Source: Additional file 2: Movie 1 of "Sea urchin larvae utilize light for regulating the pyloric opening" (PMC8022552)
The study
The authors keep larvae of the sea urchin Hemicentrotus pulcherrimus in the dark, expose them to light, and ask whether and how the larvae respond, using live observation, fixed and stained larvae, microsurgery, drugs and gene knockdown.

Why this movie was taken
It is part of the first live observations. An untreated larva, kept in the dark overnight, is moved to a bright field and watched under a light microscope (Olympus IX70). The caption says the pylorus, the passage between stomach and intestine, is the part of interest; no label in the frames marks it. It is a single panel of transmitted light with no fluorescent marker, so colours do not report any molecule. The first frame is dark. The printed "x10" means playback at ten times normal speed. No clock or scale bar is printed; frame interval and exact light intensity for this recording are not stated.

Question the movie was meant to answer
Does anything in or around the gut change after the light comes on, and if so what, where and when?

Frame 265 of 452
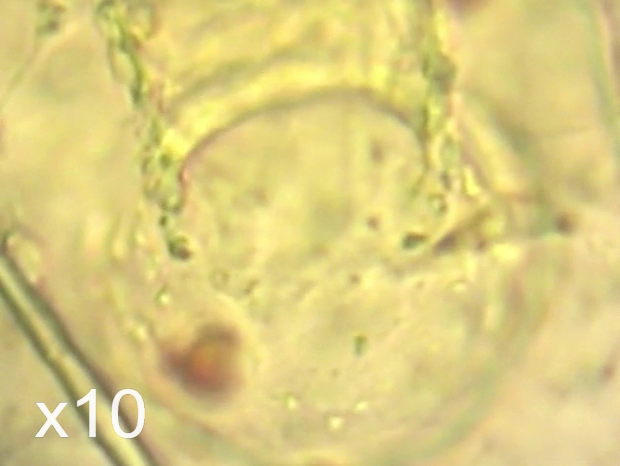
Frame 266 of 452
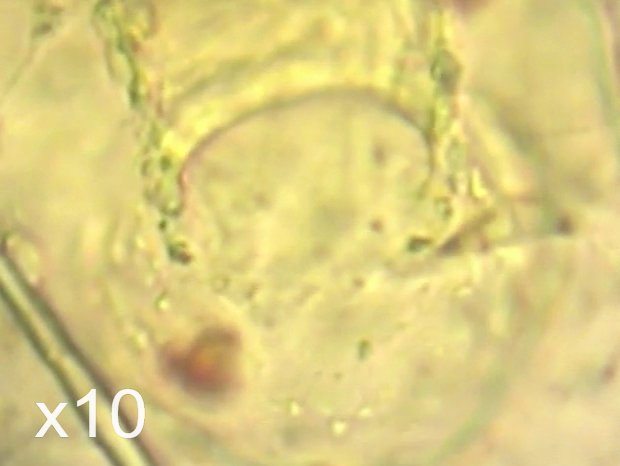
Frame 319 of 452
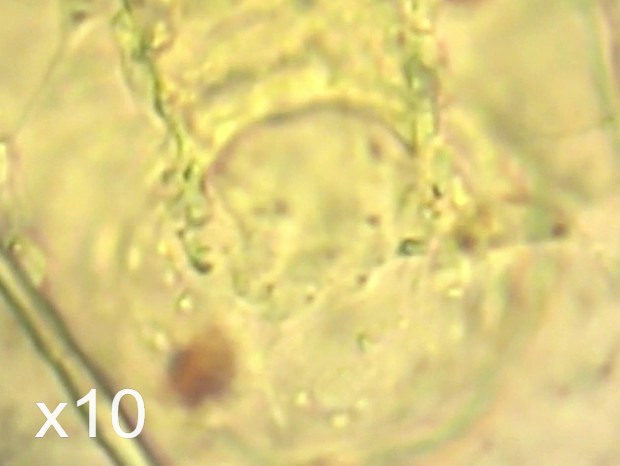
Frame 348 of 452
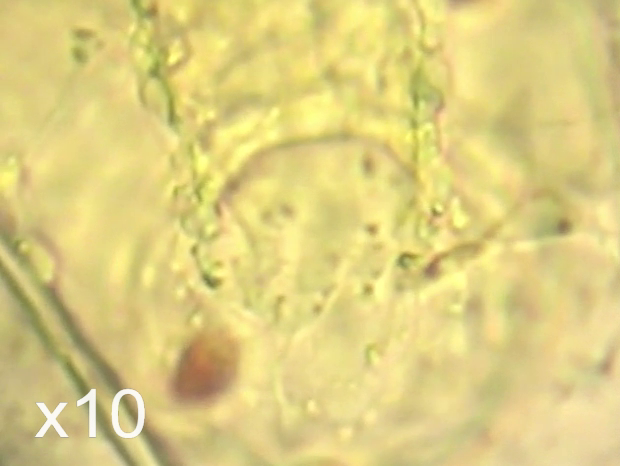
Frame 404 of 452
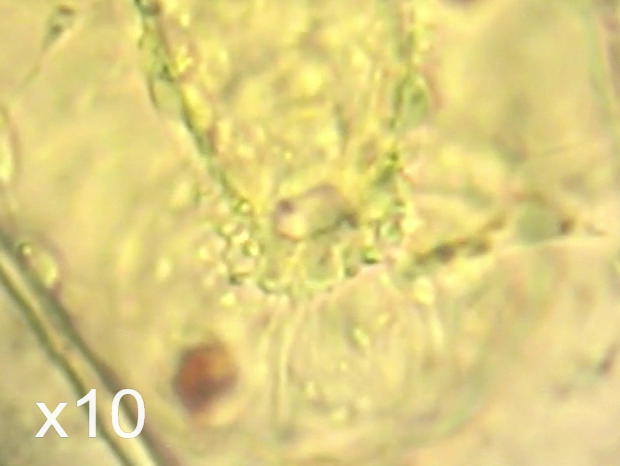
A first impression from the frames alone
The gate recloses while the lamp apparently stays on, with a rapid final collapse. The rim narrows by frame 319, partly recovers by frames 372-385, then goes from a wide arch (385) to a smaller one (397), a small oval (404) and a pucker (410-423). Sustained light therefore does not hold the gate open. Final closure takes fewer frames than opening did, which fits slow relaxation followed by active contraction. The partial recovery beforehand suggests a threshold or switch-like closure instead of steady fading of a relaxing signal (inference).

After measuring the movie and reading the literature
Lit larval gut gate shuts in fast finish
In the one sea urchin larva filmed, the gate between stomach and intestine, opened after the light came on, narrowed in steps, widened a little, and then shut about two to three times faster than it had opened, with no visible dimming of the light.

What cannot be tested comes first: there is one larva, one closure and no other movie, with no pulse-length control, lamp reading or muscle signal. The cause of closing is therefore open.

The pylorus is a ring of smooth muscle between stomach and intestine. Here it opens after the light comes on, stays wide, and shuts before the movie ends. The closing described by the first reader is real, with corrections.

I followed the rim arch and two marks beside it. Arch position varies by about 2 px over frames 220-262. From frame 315 the ring narrows in steps: the marks go from 218 px apart to 188 by frames 346-356, then back to 199 by frame 385. Frame 319 is therefore not the low point, and frame 385 is narrower than frame 319. Part of the raw dip is gut displacement, but arch height relative to the marks still falls from 157 to 129 px and returns to about 144. Then the ring collapses to a pucker by about frame 410 and radial folds appear in the intestine.

This last phase is faster than opening by two measures: 15 against 34 frames for the middle half of arch travel, and 3.7 against 1.25 px per frame for the marks over 20 frames. Against this, peak arch speeds are almost equal (4.6 and 4.4), and closing counted from its first step takes longer than opening, 83 against 62 frames. The claim holds for the final phase only.

The reader's threshold idea is weak. A similar dip at about frames 171-200 recovered without closure, so 1 of 2 dips ended in collapse. Bursts of motion outside the ring do not explain closing either: 1 of 7 went with it, and the marks began converging just before that burst. Brightness shows no drop, though camera auto-exposure makes this a weak lamp test. The best account is a transient response whose relaxing signal wanes, followed by ring contraction; both steps are inferred.

That continuing light does not hold the gate open is already in the paper: open rates are back to baseline by 6 min, and Fig S1's legend describes individual closing times. All four figures were viewed; the supplementary graphs could not be displayed. The nearest later paper says the mechanism of closing remains unclear. What is left is a small kinetic detail from one animal.

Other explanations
1. Contraction of neighbouring gut or body shuts the ring. For: motion bursts outside the ring at f340-367 and f389-401 accompany narrowing; the one at f171-192 accompanied a dip. Against: of 7 bursts between f150 and f401 only 1 went with closure; the f315-336 narrowing had no burst above threshold; convergence began before the f389 burst. The burst measure may itself include motion caused by the ring. About 15%, as trigger.
2. Spontaneous open-close cycle unrelated to light. For: 4% of pylori open at 0 min, timing varies. Against: population opening rises after light and depends on Go-opsin, 5HT2 and nNOS. Not testable in this larva. About 10%.
3. Unseen lamp dimming. Against: no brightness drop; auto-exposure limits the test. About 4%.
4. Heat, pressure or damage from bright field. The paper's 37 °C chamber control gave little opening but does not address closing. About 5%.
5. Focus or displacement. Explains part of the dip, not the 71 px convergence of the marks from f385 to f408. Under 10% for the dip, about 1% for the collapse.
6. Threshold or switch-like closure (the reader's reading): about 15%; a smooth signal decline acting on a nonlinear muscle looks the same.

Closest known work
PMC8022552 (opened; nearest): same movie; same transient opening and closure under light in populations and individuals. Left as new: only the time course of closing in one larva (steps, small rebound, faster final phase).
PMC11489725 (passages opened): same group and species, pylorus and anus over 10 min of light; says the mechanisms of anus and pylorus closure remain unclear; no rim kinetics in the passages read.
PMC5341096 (passages opened): Troponin-I is present in the pyloric sphincter, a smooth muscle; no light or closing kinetics in those passages.
PMC12630818 (passages opened): cites the light-gut link only.
The 7 searches returned no title or abstract on pyloric closing kinetics in sea urchin larvae. The earlier nitric oxide pylorus paper (ref 23) was not found and not read. Slow relaxation with faster closing being ordinary for sphincters is general knowledge, not tested here.

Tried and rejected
Automatic left-right rim width at a fixed row jumped to the outer wall and was discarded; marks and arch were used instead. Arch tracker at x=290 followed a spot inside the opening after f345 and was dropped. The marks were then tracked through opening as a second, independent speed test; it supported the faster final phase. The idea that motion bursts close the gate was tested by counting: 1 of 7. The idea that the rebound foretells a switch was weakened by the earlier dip at f171-200 without closure. Real time per frame was not measured: matching Fig 1a by eye to frames near 128-139 suggests roughly 1.5 frames per real second, so perhaps 3-4 min open, longer than the paper's mean of 1.5 min; too loose to claim.

